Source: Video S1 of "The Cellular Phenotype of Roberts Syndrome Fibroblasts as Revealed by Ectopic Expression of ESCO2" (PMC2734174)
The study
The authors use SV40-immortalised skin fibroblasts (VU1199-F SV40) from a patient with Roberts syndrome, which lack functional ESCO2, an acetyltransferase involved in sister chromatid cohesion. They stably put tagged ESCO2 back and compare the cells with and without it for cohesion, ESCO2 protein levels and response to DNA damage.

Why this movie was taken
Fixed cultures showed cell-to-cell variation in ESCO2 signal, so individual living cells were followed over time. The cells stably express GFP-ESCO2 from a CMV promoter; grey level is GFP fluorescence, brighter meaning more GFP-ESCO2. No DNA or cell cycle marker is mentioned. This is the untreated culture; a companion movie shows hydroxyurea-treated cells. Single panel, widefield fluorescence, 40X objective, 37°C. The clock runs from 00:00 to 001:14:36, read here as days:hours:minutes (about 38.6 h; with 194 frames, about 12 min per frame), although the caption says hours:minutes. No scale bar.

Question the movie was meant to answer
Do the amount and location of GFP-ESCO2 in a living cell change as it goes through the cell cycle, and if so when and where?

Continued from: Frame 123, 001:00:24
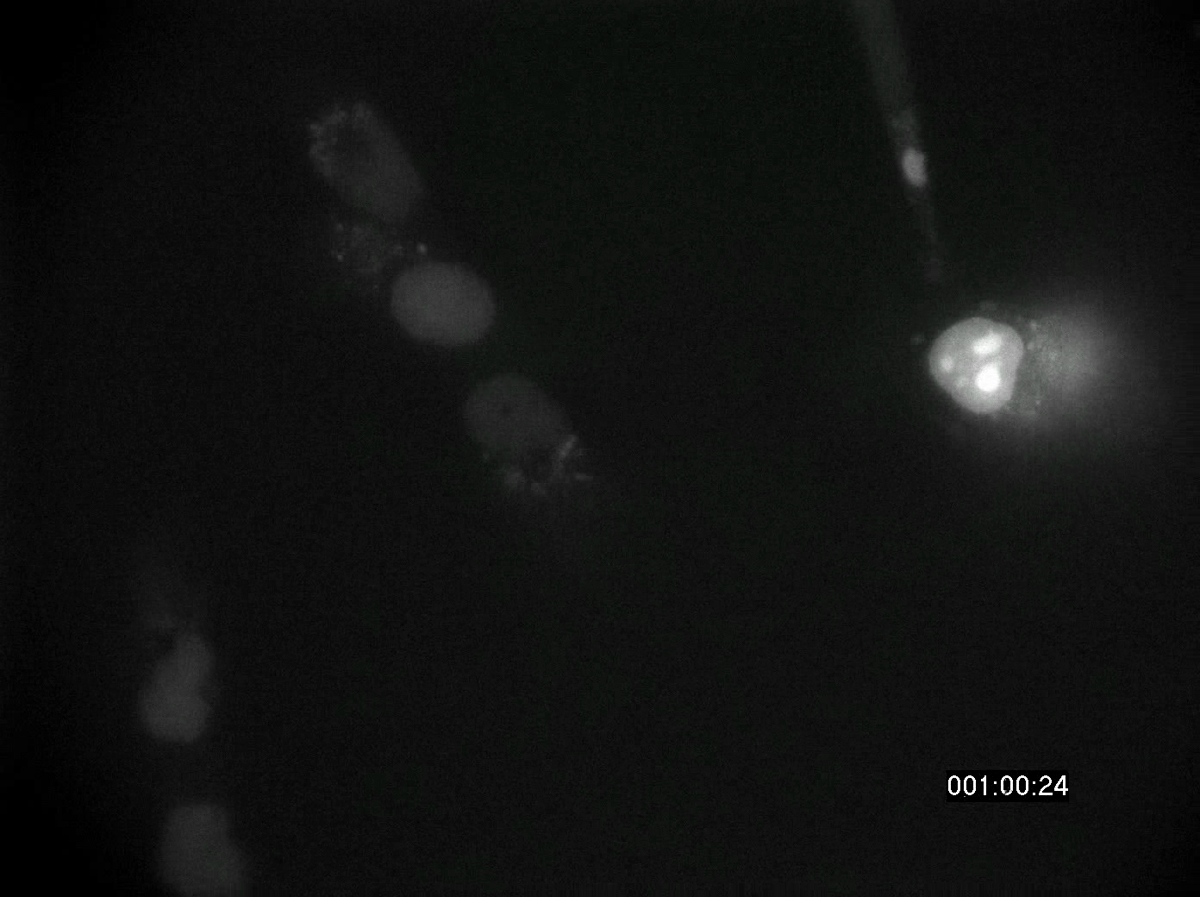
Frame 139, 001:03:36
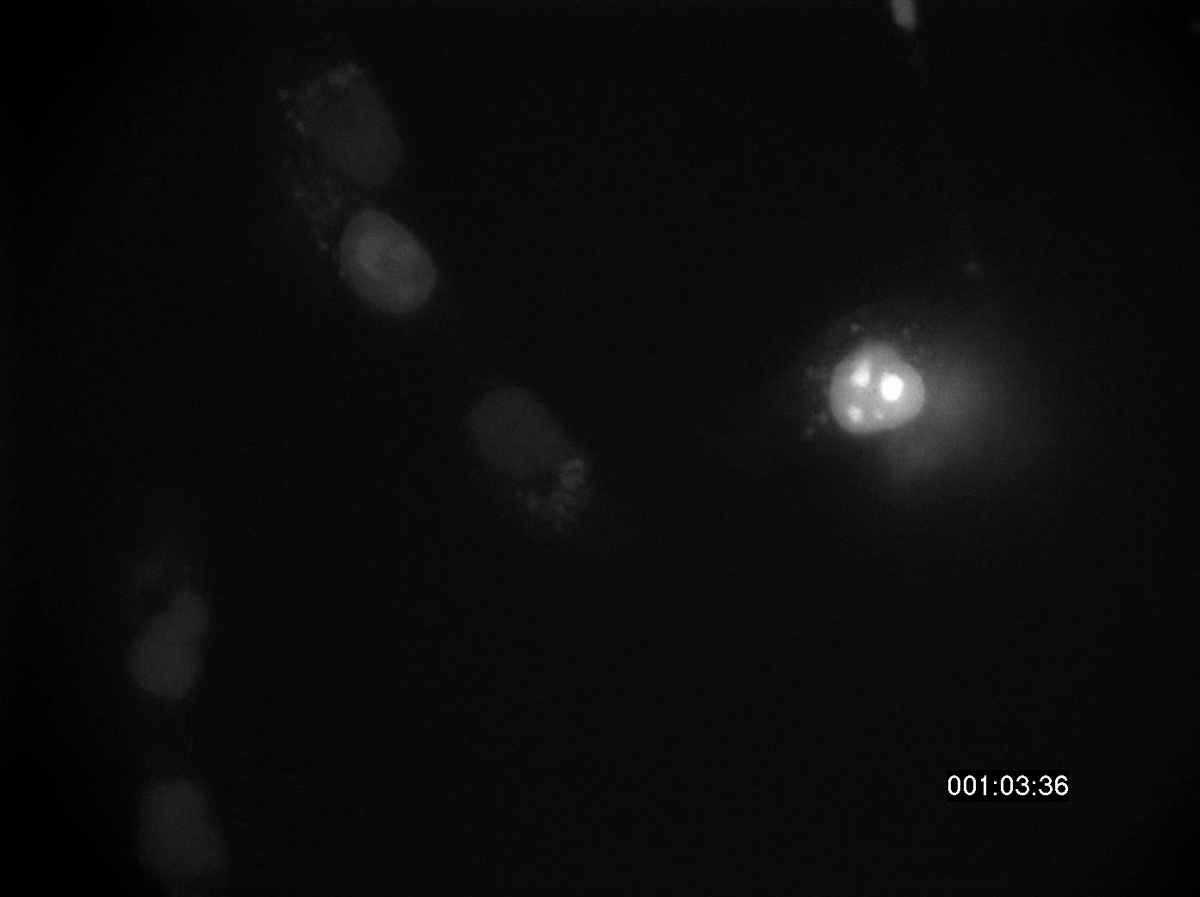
A second nucleus now begins to accumulate and concentrate its GFP-ESCO2, while the first reaches a plateau. The middle cell of the migrating row, probably the suspected sister, gains about 60% in nuclear signal between 00:24 and 03:36; its protein is fairly even until about 02:36, then forms patches by 03:36. Both first daughters look dimmer through rescaling, but against the background they too rise slightly, by roughly a third. The youngest pair stays nearly level, so changing illumination is an unlikely cause. If these are sisters, they take the same path a few hours apart, softening my "out of step" reading; S phase is plausible but unmarked.

The brightest cell gains another 40%, levelling off from about 02:30, and keeps its patches as they become compact, rounded foci. Such persistence fits stable nuclear compartments or protein condensates more than briefly replicating DNA. Its cytoplasmic granules shift away from the hazy cell by 02:00 and the nucleus moves that way, as if the cell repolarises.

The newcomer advances until 01:24, then retreats, possibly through contact inhibition. The youngest pair stays in interphase.

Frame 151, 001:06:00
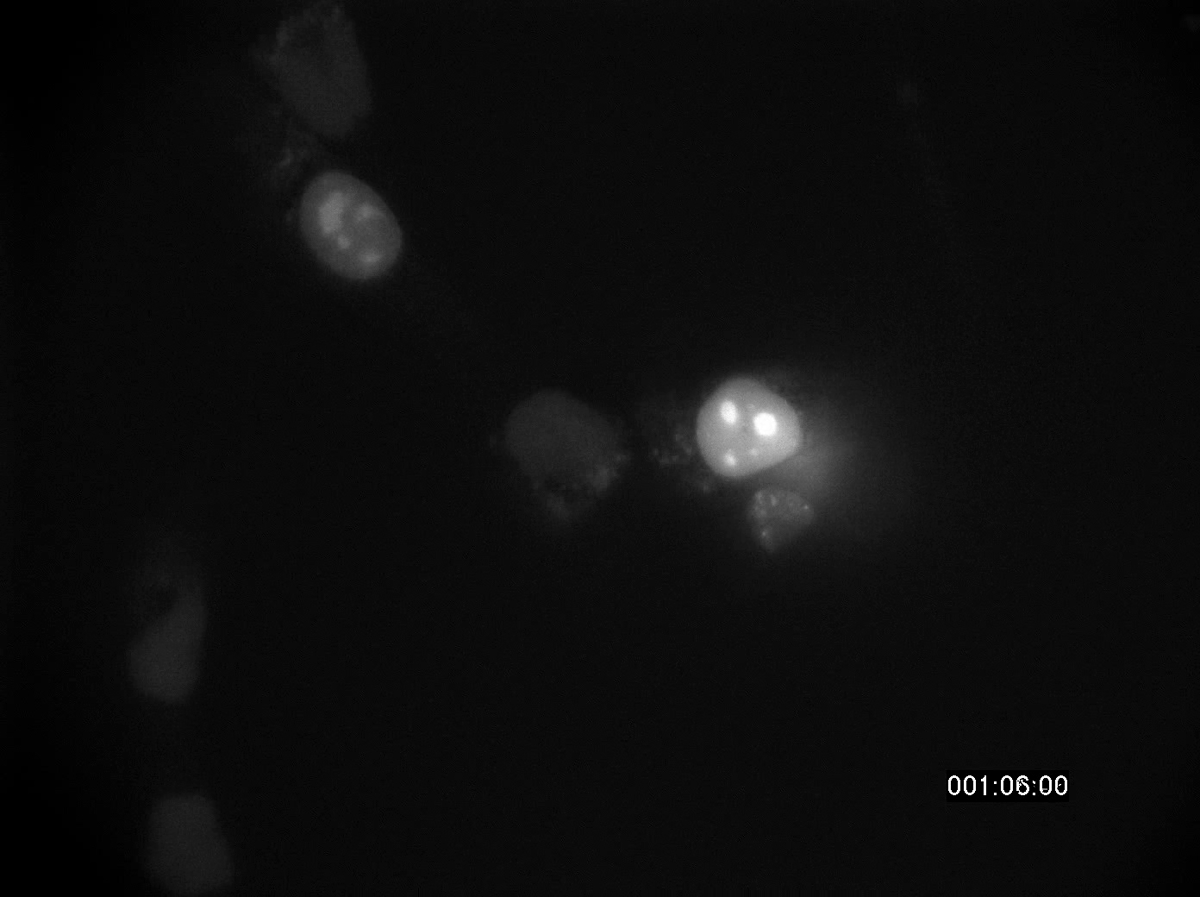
The second nucleus completes the change it had begun: the suspected sister in the migrating row raises its nuclear GFP-ESCO2 by about 60% and gathers it from vague patches into several distinct foci by 06:00, with none visibly spreading into the cytoplasm. It now resembles the brightest nucleus in pattern, roughly five hours behind it and about a day after their probable division, which strengthens the idea of a shared path. S or G2 remains possible. The first daughters, though older, still hold the protein evenly, but the one nearer the brightest cell has now gained about 40%. Foci may therefore form once enough GFP-ESCO2 has built up to condense or fill nucleoli, and the first daughters may simply cycle more slowly.

The brightest nucleus has stopped gaining protein and keeps the same foci in nearly the same arrangement as its cell migrates toward a first daughter, cytoplasmic granules leading, so they behave as stable compartments. Beside it, a small dotted body sharpens from 05:36, perhaps a fragment of the hazy cell or a separate nucleus entering focus. The newcomer withdraws, leaving a faint process. No cell divides.

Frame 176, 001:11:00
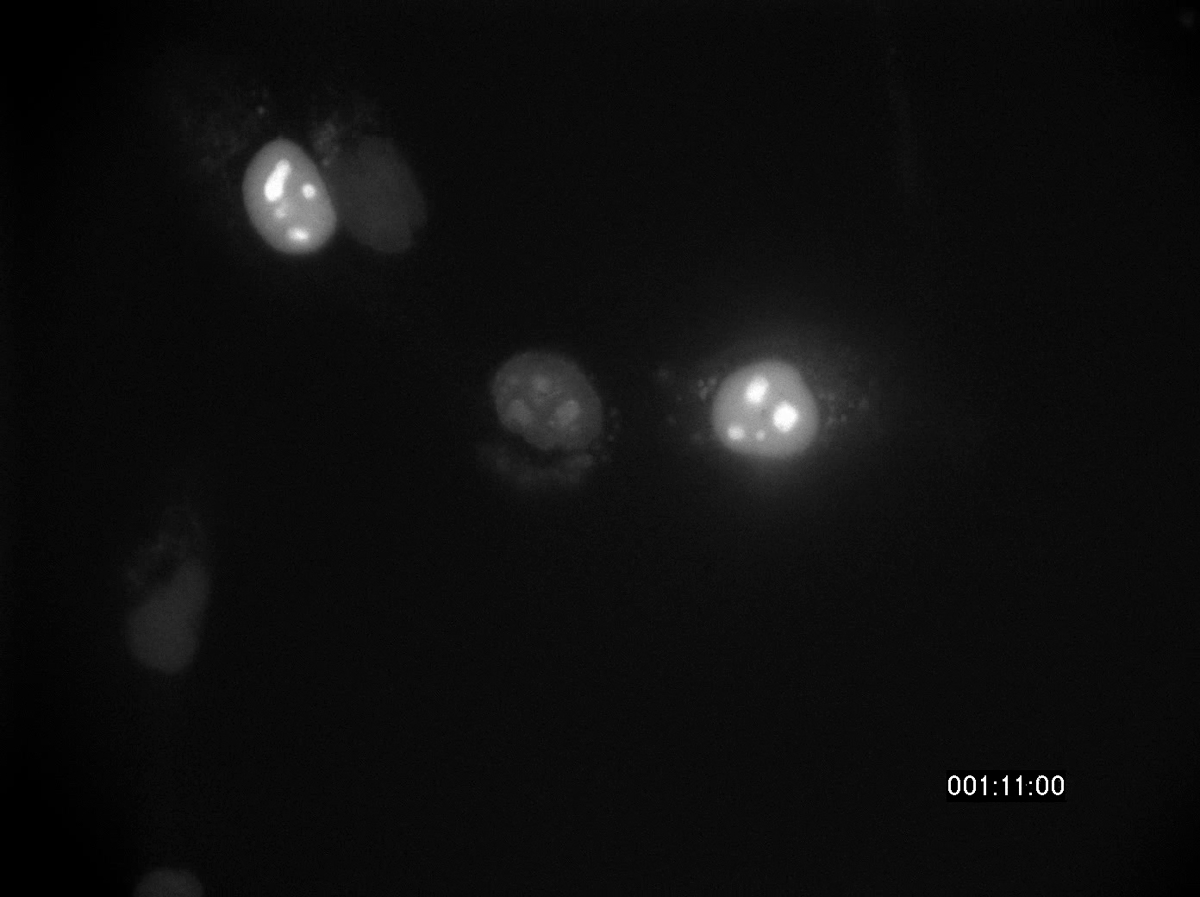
A third nucleus joins the sequence: the first daughter nearest the brightest cell doubles its nuclear GFP-ESCO2 between 06:00 and 11:00 and starts gathering it into patches about 29 hours after its division. The protein is even until about 07:36, is mottled from 08:24 and forms several broad patches by 11:00. Its rise began hours before the patches, and the patches appear at about the level at which the suspected sister formed its own. A concentration threshold therefore fits as well as a cycle-linked change, and the cycle could act by setting the amount. The other first daughter, now beside the suspected sister, stays even and gains later, mainly from about 10:00, so age alone does not set the timing. The youngest pair is still nearly level.

The suspected sister's nuclear signal also doubles, and its foci grow brighter and sharper, one of them elongated, showing continued accumulation. The brightest nucleus has held foci for about 12 hours, most of that time at a plateau, without dividing. This is long for late S or G2 alone, although one starting nucleus kept patches for over ten hours before it divided. The dotted body is lost from view after 06:48, probably through movement or defocus. No cell divides.

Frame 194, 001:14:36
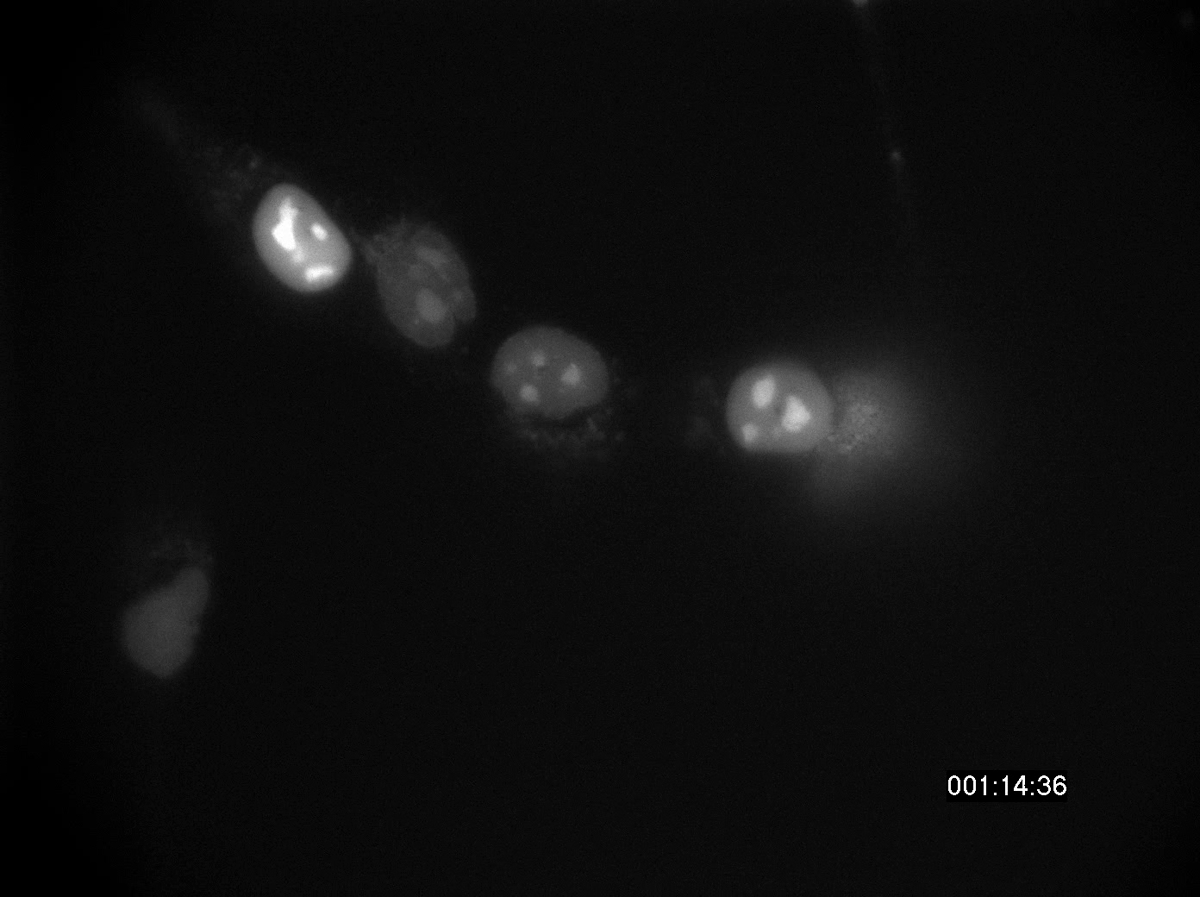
The second first daughter now gathers its GFP-ESCO2 into patches, so both daughters of the first division follow the same course a few hours apart. Its nuclear signal rises by nearly half as the protein, even at 11:00, becomes mottled by about 12:48 and distinctly patched by 14:36, some 35 hours after division. Its sister's broad patches meanwhile tighten into compact foci, and that nucleus now contains about as much GFP-ESCO2 as their mother's did at the start. The visible member of the youngest pair stays even at about 27 hours, but its signal has climbed by more than half since 11:00: accumulation again precedes foci.

The suspected sister's elongated focus broadens irregularly, suggesting fusion or growth, and this nucleus now outshines the formerly brightest one, which loses roughly a quarter of its nuclear signal. There, the main foci become angular; they persist but are less fixed than I described. Degradation, bleaching or a shift in focus could explain the fall, and haze from a neighbouring body complicates it.

No cell divides again, so foci are not shown leading to mitosis in these followed cells. Overall, GFP-ESCO2 is nuclear in interphase and cell-wide in mitosis; it falls at mitotic exit, stays low for many hours and then builds up again.

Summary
GFP-ESCO2 in these fibroblasts changes in both place and amount. Two clear divisions (about 02:24–04:12 and 10:12–11:24) and one probable division (about 05:00–06:00) follow nuclei with patches. At mitosis the protein fills the rounded cell without visible chromosome enrichment, probably after nuclear envelope breakdown, and its total holds steady until the cell divides. It then falls: the first daughters together hold about half of their mother's signal by 07:24, and the youngest pair about 55% by 12:00 and 40% by 14:36. What remains returns to daughter nuclei, often lobed or bent, within about an hour in the clear cases.

The daughters migrate and stay low and mostly even for many hours. GFP-ESCO2 then builds up again: from about 20:30 in one suspected sister, about 001:00:30 in the other, after about a day in the first daughters, and from about 001:10:00 in the visible younger daughter. Nuclear signal rises roughly 2.5- to 6-fold in the first four and 1.8-fold so far in the last. Foci appear hours after the rise begins, by 22:48, 001:03:36, 001:08:24 and 001:12:48. No followed cell divides after acquiring them.

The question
The movie largely answers it. Location changes at mitosis (02:24–04:12; 10:12–11:24), and within interphase even nuclei (16:48) become focal in four cells by 001:14:36. Amount also changes: it drops from division into early G1 and rises about 15–23 hours later. The display scale changes through the movie, so these comparisons use each cell's brightness against the background; the last undivided nucleus stays nearly constant on this scale for ten hours, which supports it. As a CMV promoter drives expression, protein turnover is a likely cause. HeLa cells show the same fall after division and later rise, with APC/C-dependent loss in G1 (PMC9884251). The rise probably marks S phase, and in the hydroxyurea companion movie, where replication is blocked, nuclei also brighten and gain foci. No marker shows S-phase entry directly, and no complete cycle between two divisions is followed.

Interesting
First, GFP-ESCO2 foci may be filled nucleoli, heterochromatin or condensates. Dark, nucleolus-like spots in one first daughter (16:48, 001:00:24) precede compact foci (001:14:36), and GFP-ESCO2 enters nucleoli in HeLa cells (PMC9884251), so I lean toward nucleoli. Live nucleolar, heterochromatin and PCNA markers, with endogenously tagged ESCO2, would separate these.

Second, foci may need a threshold amount. In one suspected sister and both first daughters they appear at similar nuclear levels, while the younger daughter, just reaching that level, is still even at 001:14:36. The brightest nucleus is harder to compare because of haze beside it. Varying expression in cells held in S phase would test this.

Third, first daughters develop foci about four hours apart, and the suspected sisters about five. Sisters may enter S phase at different times, or differ in inherited protein or DNA damage. The delay is fairly clear; its cause is not, and one pairing is uncertain. Lineage tracking with a cell cycle reporter and damage marker would help.

